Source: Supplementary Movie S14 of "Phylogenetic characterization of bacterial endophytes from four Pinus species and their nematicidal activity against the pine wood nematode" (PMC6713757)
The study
The authors isolate bacteria living inside the needles, stems and roots of four Pinus species in Korea, identify them by 16S rDNA, and test their ethyl acetate crude extracts in vitro on eggs, L3/L4 juveniles and adults of the pine wood nematode Bursaphelenchus xylophilus, which causes pine wilt disease.

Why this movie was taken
It is the adult-stage test of the extract from one isolate, Stenotrophomonas sp. (EB 394), at 1,000 ppm, about 24 h after treatment. Companion movies show adults in water, in solvent (3% DMSO in methanol), in the nematicide abamectin, and in a Bacillus extract. Adults were grown for 9 days on the fungus Botrytis cinerea; their average length is 773 µm. It is a single greyscale microscope view with no fluorescent marker mentioned. Seven frames; the printed clock runs from 00:00 to 00:06 s, so about 1 s per frame. Scale bar 100 µm.

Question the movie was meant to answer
What is the state of the adult nematodes after 24 h in this extract, and do they move or change posture during the recording?

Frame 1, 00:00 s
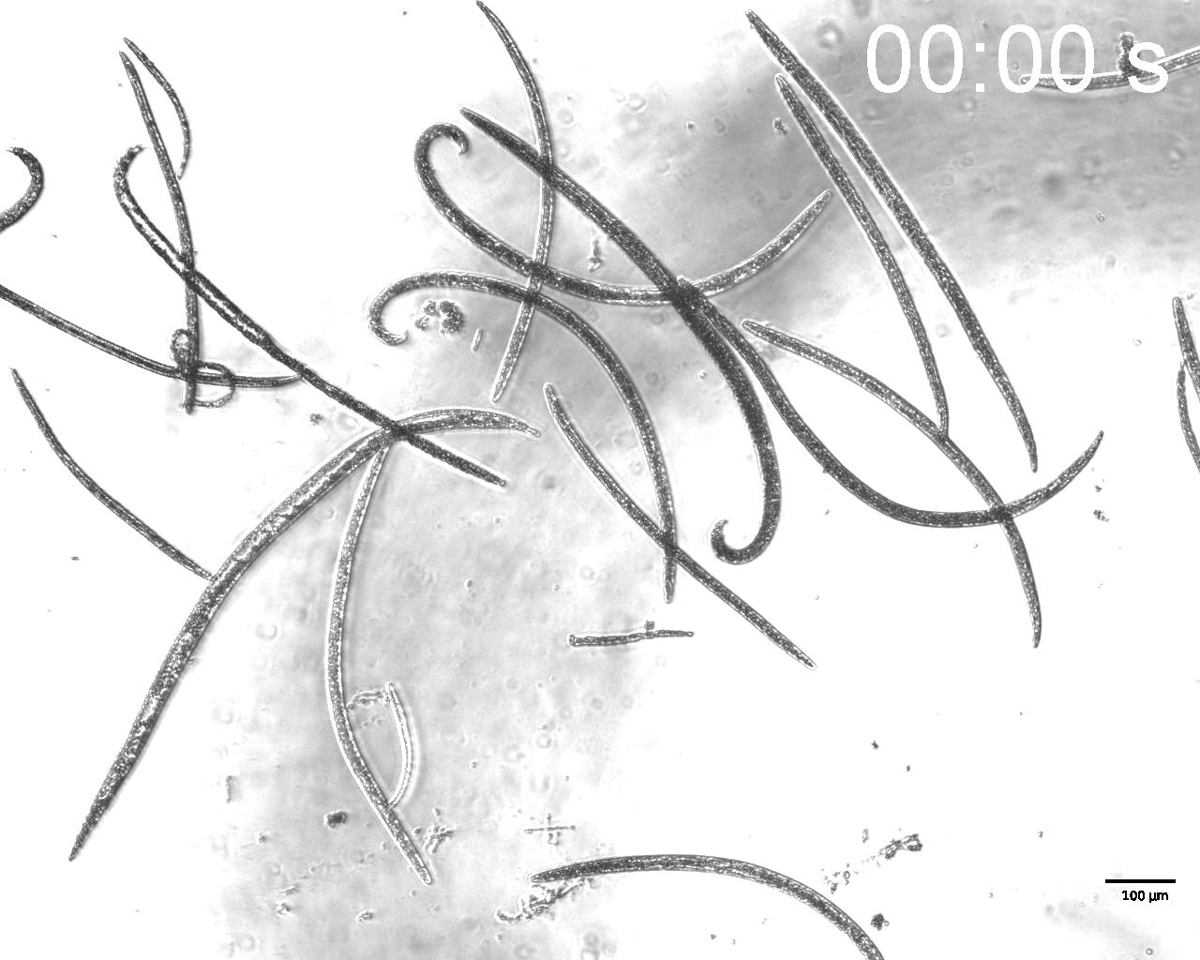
These are pine wood nematodes, each a tube of flexible cuticle around pressurised fluid, gut, gonad and longitudinal body-wall muscle. In a living nematode, motor neurons contract the dorsal and ventral muscle in alternation against that hydrostatic skeleton, sending S-shaped waves along the body. The experiment asks whether 24 h in the Stenotrophomonas extract has stopped this nerve-muscle output, by paralysis or death.

Most bodies now hold a nearly straight rod or a single shallow arc, with few of the repeated bends expected of active swimming. In other work, B. xylophilus were scored dead when straight and still motionless after transfer to clean water (PMC4941398), so the postures suggest lost or weak muscle drive, but one frame cannot establish immobility. Several long bodies end in a tight hook; these are probably males, whose tails curve ventrally, although local contraction could also bend them.

The body walls look largely continuous and most interiors are densely granular, so the extract has not caused widespread rupture or dissolution. The population is mixed in size: the longest animals, about 780 to 1,000 µm, fit adults, those of about 420 to 670 µm could be small adults or late juveniles, and a few of about 170 to 230 µm are probably young juveniles or emptied cuticles. The coming seconds test movement; the solvent control is needed to attribute any effect to bacterial compounds.

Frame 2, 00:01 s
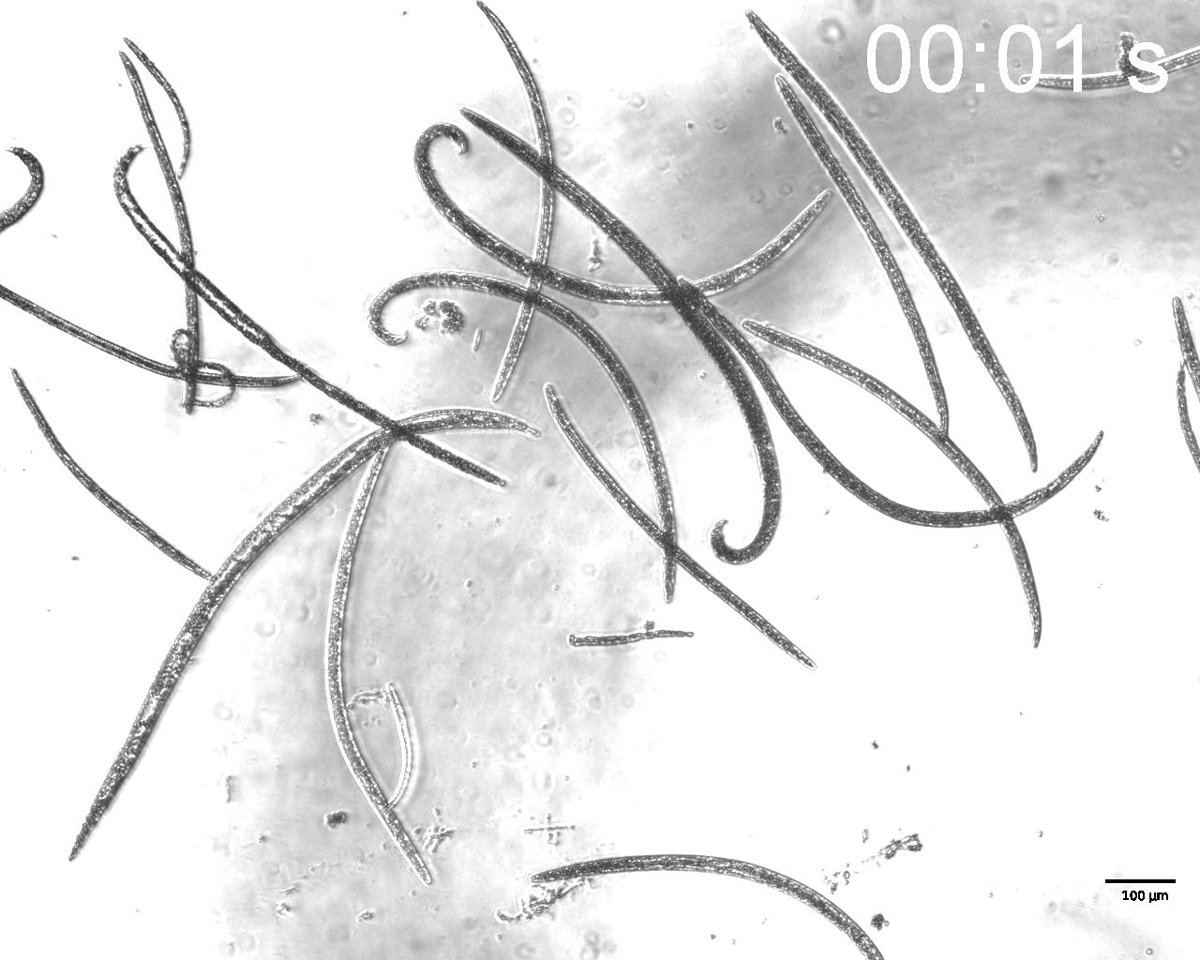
The adults produced no detectable body movement over this second: every rod, arc and hooked tail keeps its shape, and heads, tails and the points where bodies cross stay in place to within about a micrometre. In the companion solvent movie, most adults bend, travel and change shape completely within the same one-second step, so the motor circuit here is probably not driving alternating dorsal and ventral contraction in any visible animal. That so many adults are still together makes a chance pause in each less likely.

The hooked tails neither tighten nor relax, which fits fixed male tail curvature or a set posture better than an ongoing contraction wave, though sustained muscle tension could also hold them. One second cannot separate death from paralysis or quiescence, since a paralysed worm with intact cuticle would look the same; recovery after rinsing or a response to touch would be needed.

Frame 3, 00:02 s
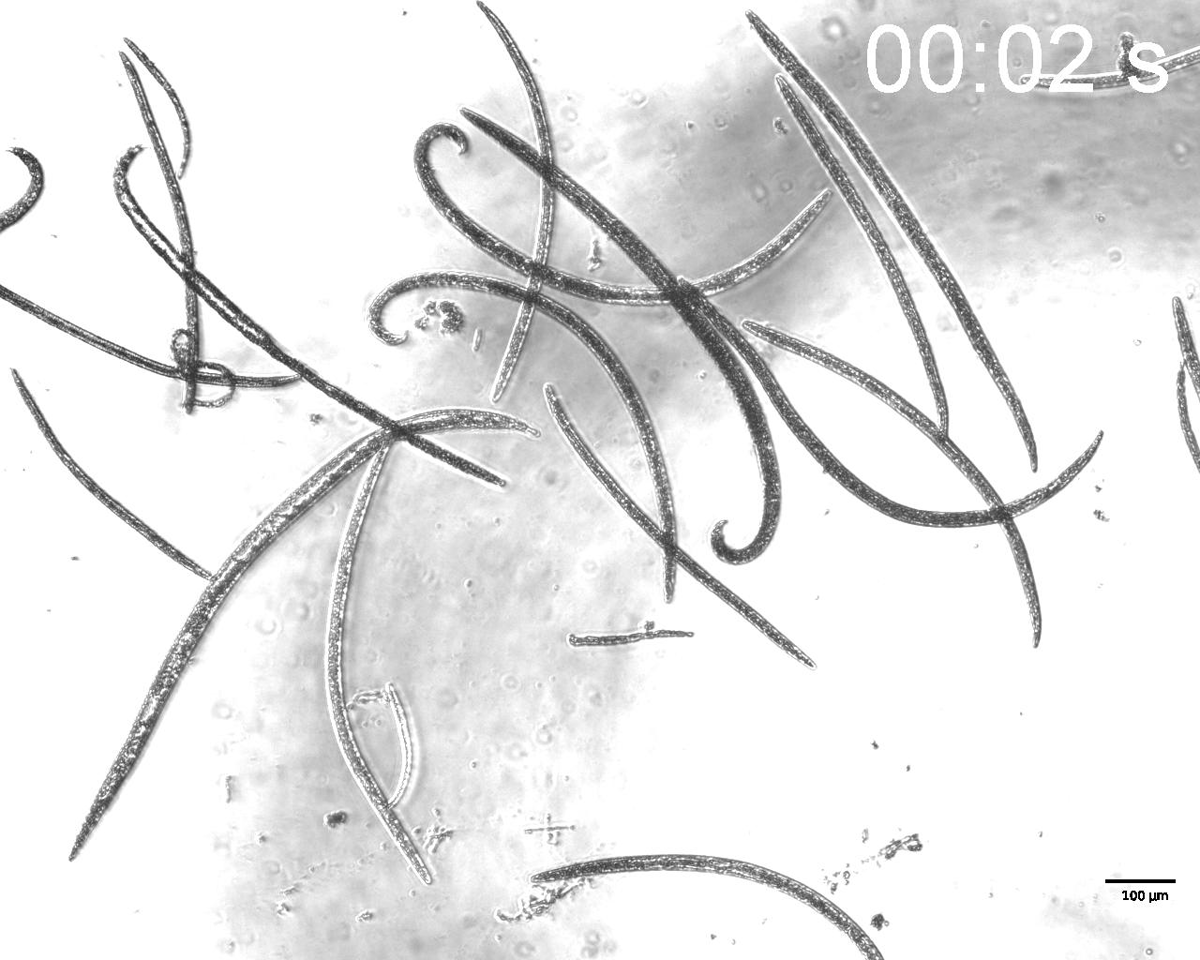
The adults again made no active movement, so the apparent stillness of the motor system now spans two seconds. Rods, arcs and hooked tails keep their curvature, and the slender head and tail ends do not probe or flick. The one detectable shift is in a hook-tailed probable male, whose free front end is displaced sideways by just under 1 µm. This is probably passive, because out-of-focus particles suspended in the liquid drift the same way by several micrometres, and nothing resembling a bend travels along its body.

The granular contents keep the same coarse pattern along the bodies. A contraction passing along the muscle would be expected to squeeze and shift the gut and gonad inside the pressurised body, so this argues against strong contractions hidden within a fixed outline. Fine pharyngeal or stylet activity is not resolved here, and a twitch that reversed between frames could be missed. The adults are therefore best called immobile, with death still unproven.

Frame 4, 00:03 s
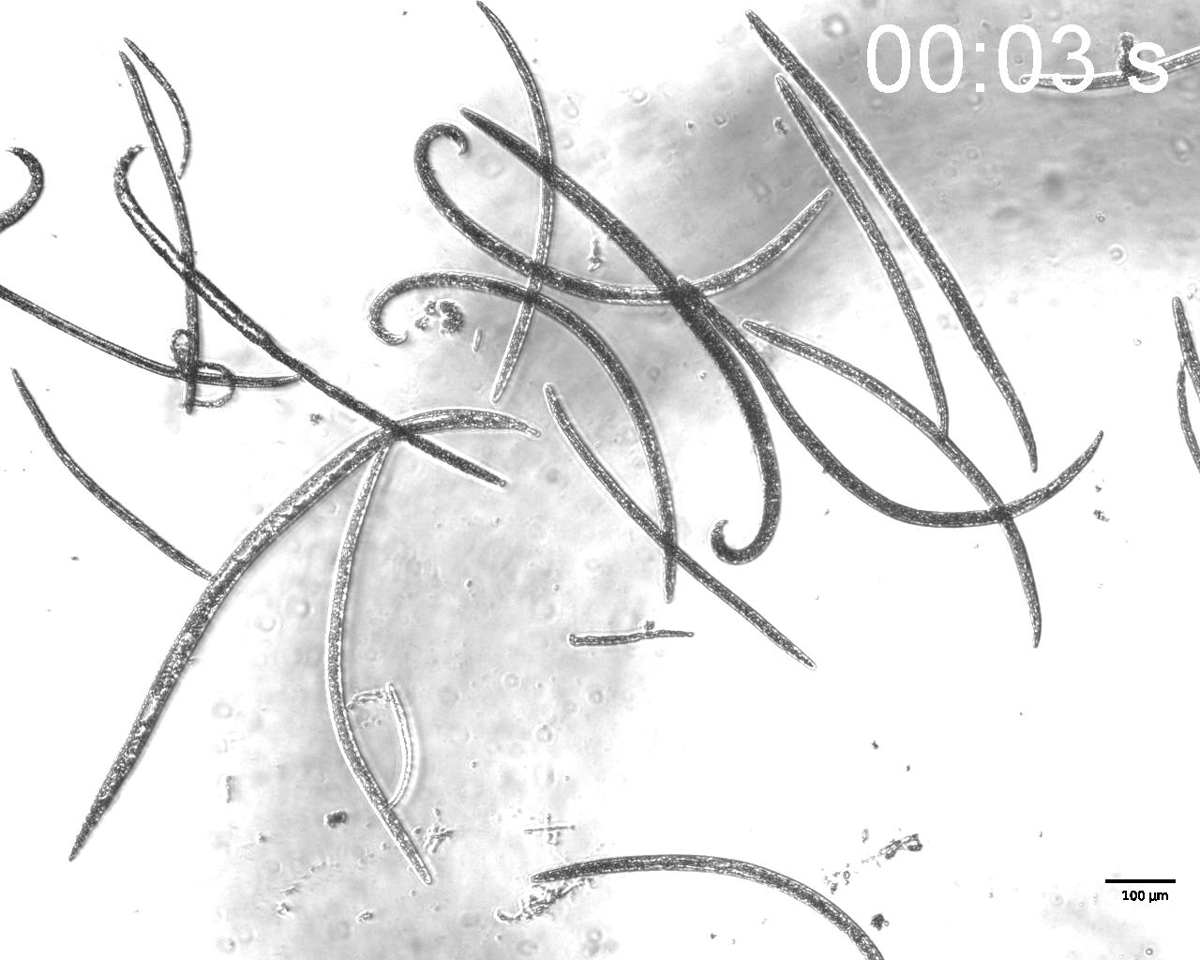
The adults show no visible change again, so their motor output has now been absent for three sampled seconds. In *C. elegans*, head muscles are driven mainly from the nerve ring and body muscles from the ventral nerve cord. If *B. xylophilus* is wired similarly, the stillness of both heads and trunks suggests a general failure of nerve, muscle or energy supply rather than loss of one local circuit. The hook-tailed probable males and the straighter adults are equally still, so the immobility is not confined to one posture or probable sex.

The liquid itself is not still: settled particles stay put, but suspended ones drift by roughly 2 to 5 µm in this second, mostly in a shared direction. That slow, even flow fits passive currents in the drop, and no animal is seen stirring it. The worms therefore hold their shapes while the fluid around them moves. Body outlines remain largely filled, without visible new collapse or leakage. This fits either paralysis or death with the cuticle still intact, and does not identify the extract's target.

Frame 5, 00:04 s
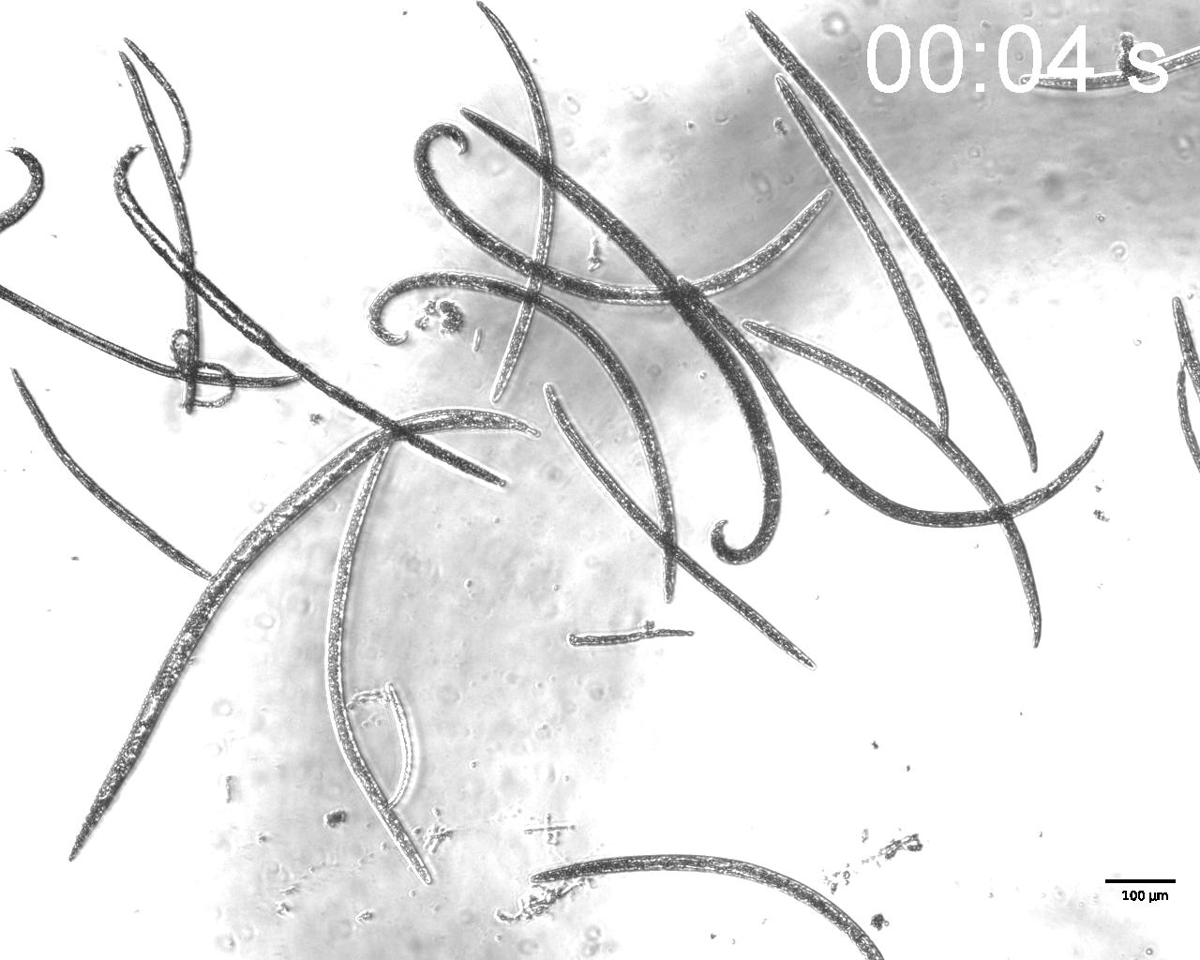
The adults again show no active movement, so their immobility now covers four sampled seconds. In the large adult with a gently arched front end, the small knob at the tip is probably the offset lip region typical of *Bursaphelenchus*. It stays in place beside the similarly knobbed tip of the darker adult crossing it, so neither probable head is searching or withdrawing. One end of the shortest body shifts by just over 1 µm without bending, in the direction in which the suspended particles drift, so it is probably carried by the liquid.

The darker adult has an abrupt narrowing along its trunk, and this also stays put. On one side of it the body has a clear central channel between dark walls; on the other the contents are dark and compact. The narrowing is therefore probably a fixed boundary in body filling, with local damage or a twist also possible, rather than a travelling contraction.

The mostly open arcs argue against the spastic paralysis that cholinergic agonists such as levamisole cause in nematodes (PMC5931475). Adults in the companion abamectin movie lie in similar open arcs and hooks, but so do those in the Bacillus extract, so posture cannot identify the mechanism, and dead animals could look the same.

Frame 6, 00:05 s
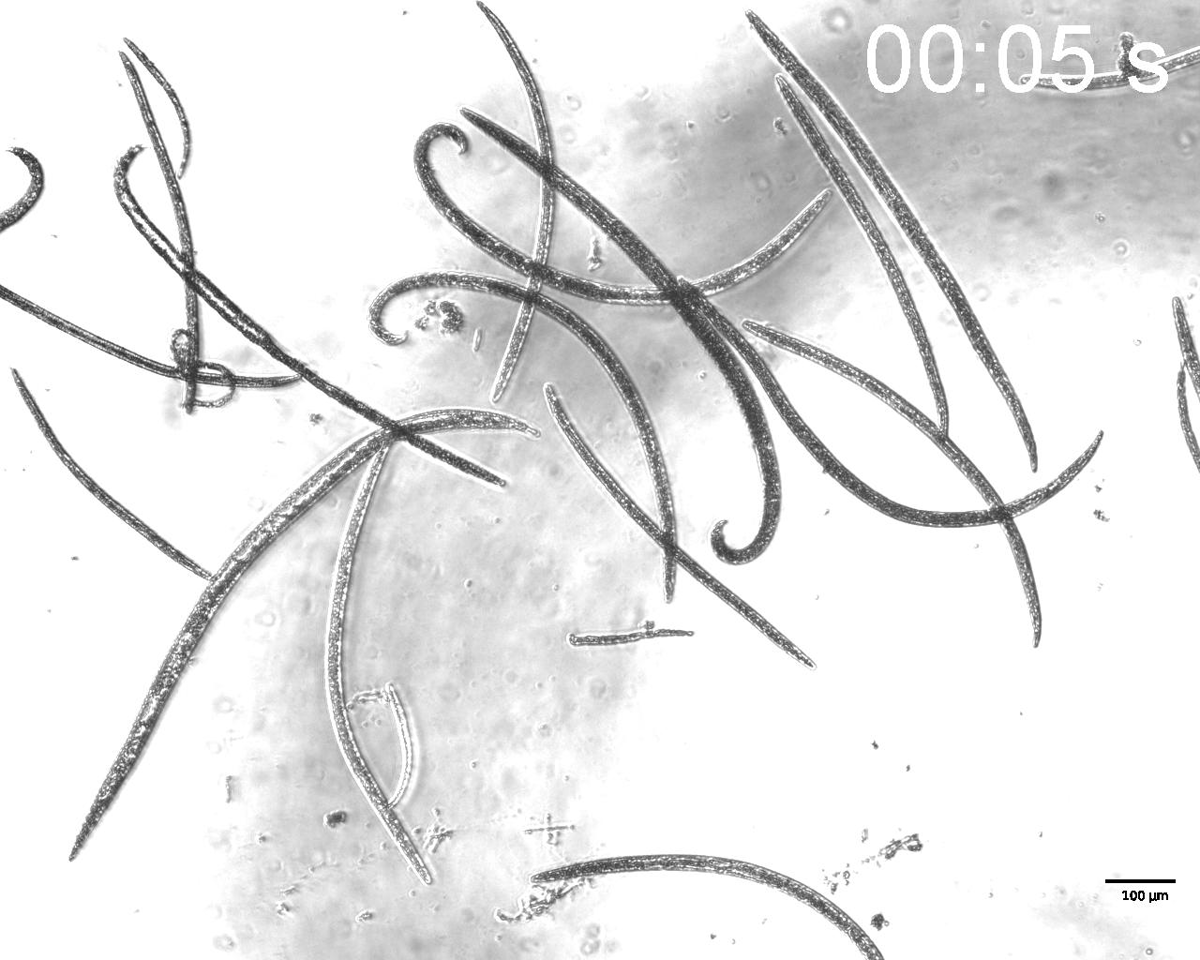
The adults again show no visible movement, so their immobility now spans five sampled seconds. Where one slender animal's tip rests against the flank of another, neither pulls back, and the nearby hooked tail keeps its curl. In *C. elegans*, touch neurons can trigger withdrawal from contact, but these bodies were already touching when the movie began and the response could have habituated, so this is not a substitute for a fresh prod.

The dense granularity of most bodies is not clear evidence of healthy stored reserves. Swimming adults in the companion water and solvent movies more often show a clear channel along the body, whereas immobile adults in the abamectin and Bacillus movies look dark and granular as these do. Granular filling may therefore be part of the immobilised state, for example through tissue coagulation or redistributed lipid, although lighting differs between movies. It neither shows that cells can still make ATP nor rules out energy failure. The mostly continuous outlines suggest that the cuticle, and perhaps some internal pressure, still supports the bodies, which is possible in paralysed or recently dead worms.

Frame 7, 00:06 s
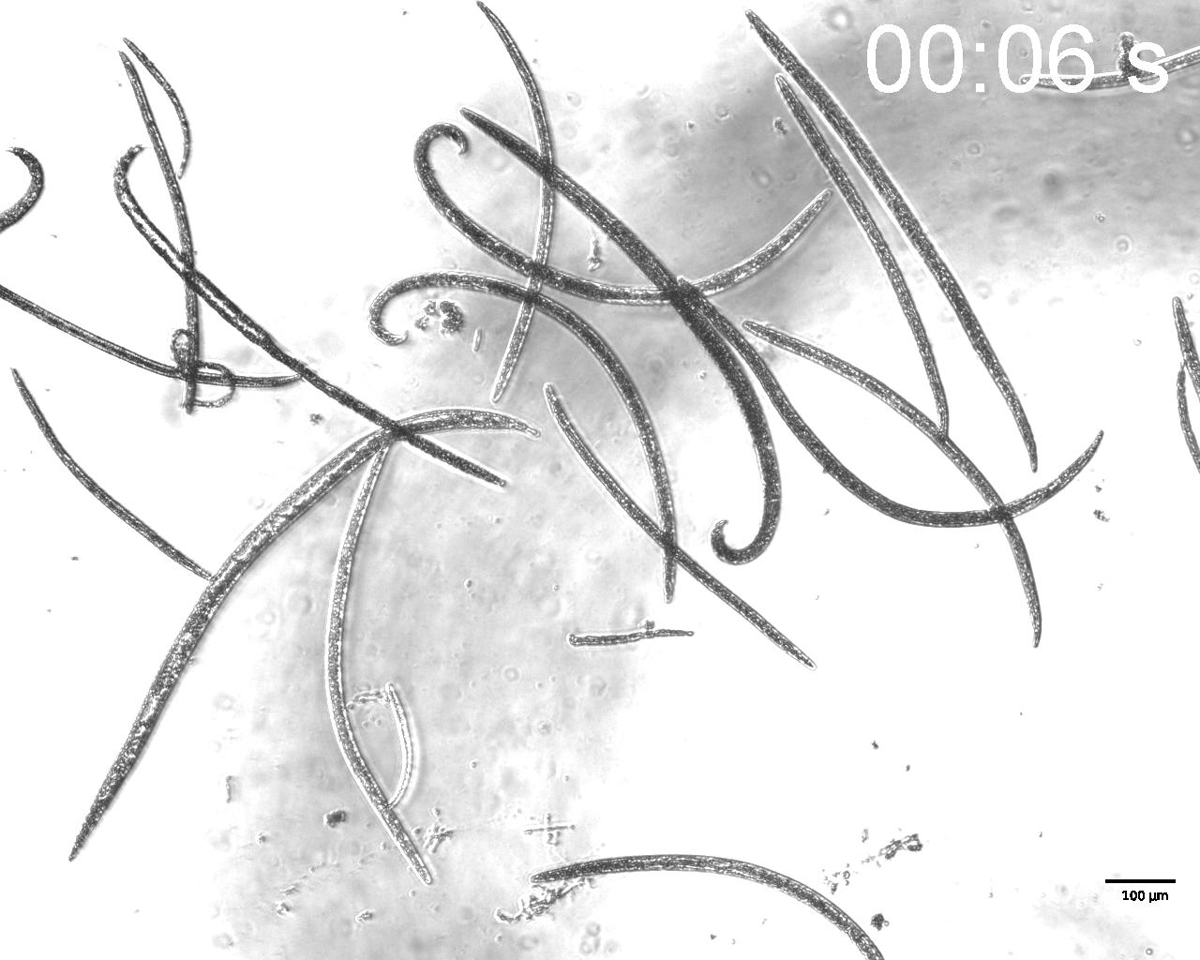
The adults show no active movement in the last second, so neither locomotion nor a posture change appears anywhere across the six-second recording. Heads, hooked tails and crossing trunks keep their positions to within about 1.5 µm, while suspended particles drift some 20 µm over the whole recording. After 24 h in this extract, the visible adults are immobile, and probably either dead or deeply paralysed.

The smallest bodies do not bend either. A short one, about 170 µm long with an uneven outline, may be a shrunken juvenile or a body fragment. The pale curved one has a granular strand at one end, possibly leaked contents or just attached debris. Among the adults, most stay filled, but the darker one has a ragged-looking hind end, a cleared central channel and a fixed narrowing, so internal deterioration may not be limited to small individuals.

Overall this would fit failure of nerve, muscle or energy metabolism before gross cuticle breakdown. Confirming death needs a prod or rinse-recovery test. The vigorously swimming adults in the companion solvent movie make DMSO and methanol alone an unlikely cause.

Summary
An adult pine wood nematode moves when motor neurons alternately contract its dorsal and ventral body-wall muscle. Internal fluid pressure and the elastic cuticle turn these contractions into travelling bends. After about 24 h in the *Stenotrophomonas* extract, the adults showed no such output. At 00:00 s most lay as straight rods or shallow arcs, and several had tightly hooked ends, probably male tails. From 00:00 to 00:06 s, bodies kept their curvature, heads and tails did not probe, and crossing animals did not slide past one another. The largest shifts, about 1.5 µm, were probably passive, because suspended particles drifted the same way by about 20 µm. Granular contents kept their pattern, arguing against strong contractions hidden within fixed outlines. Most adults remained filled and largely continuous in outline, so movement was absent without widespread cuticle rupture. This fits failure of nerve, muscle or energy supply, through either death or deep paralysis. The onset came before recording, so the movie shows an established state and cannot reveal the sequence or molecular target.

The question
The movie answers the movement part clearly, at about one sample per second: the visible adults neither swim nor change posture, although a twitch between samples could be missed. In the companion water and solvent movies most adults swim and reshape within one second, so the solvent alone is an unlikely cause; the abamectin and Bacillus movies look much like this one. It answers the state of the animals only partly. They are immobile, mostly straight or gently arced, and largely intact. Death is likely but unproven, because paralysed worms could look the same and no prod or rinse-recovery test is shown. The authors' legend scores 79% of adults as dead and paralysed, so this field, where none moves, probably does not sample the survivors.

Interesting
1. Most adults lie in open arcs with filled bodies, as do those in abamectin. This could mean slack muscle after neuromuscular or energy failure, rather than spastic contraction. I am moderately sure of the posture but unsure of the cause. Filming from extract addition, measuring body length and ATP, and testing recovery after rinsing would help.

2. Most treated bodies look darker and more evenly granular than the swimming controls, which often show a clear channel along the body. One dark adult has both: a cleared channel on one side of an abrupt, fixed narrowing and dense contents on the other. These may mark tissue coagulation, moved lipid or uneven filling. My confidence is low, since lighting differs between movies. Focal stacks, lipid and membrane-integrity dyes, and matched illumination could distinguish these.

3. Bodies range from about 170 to 1,000 µm, so juveniles are probably present among the adults. The smallest include a pale and an uneven one, which could be juveniles that lost integrity sooner, shed cuticles, or fragments. My confidence is low, since they may predate treatment. Staged juveniles and adults filmed side by side over 24 h, with viability dye and higher magnification, would test whether susceptibility depends on stage.

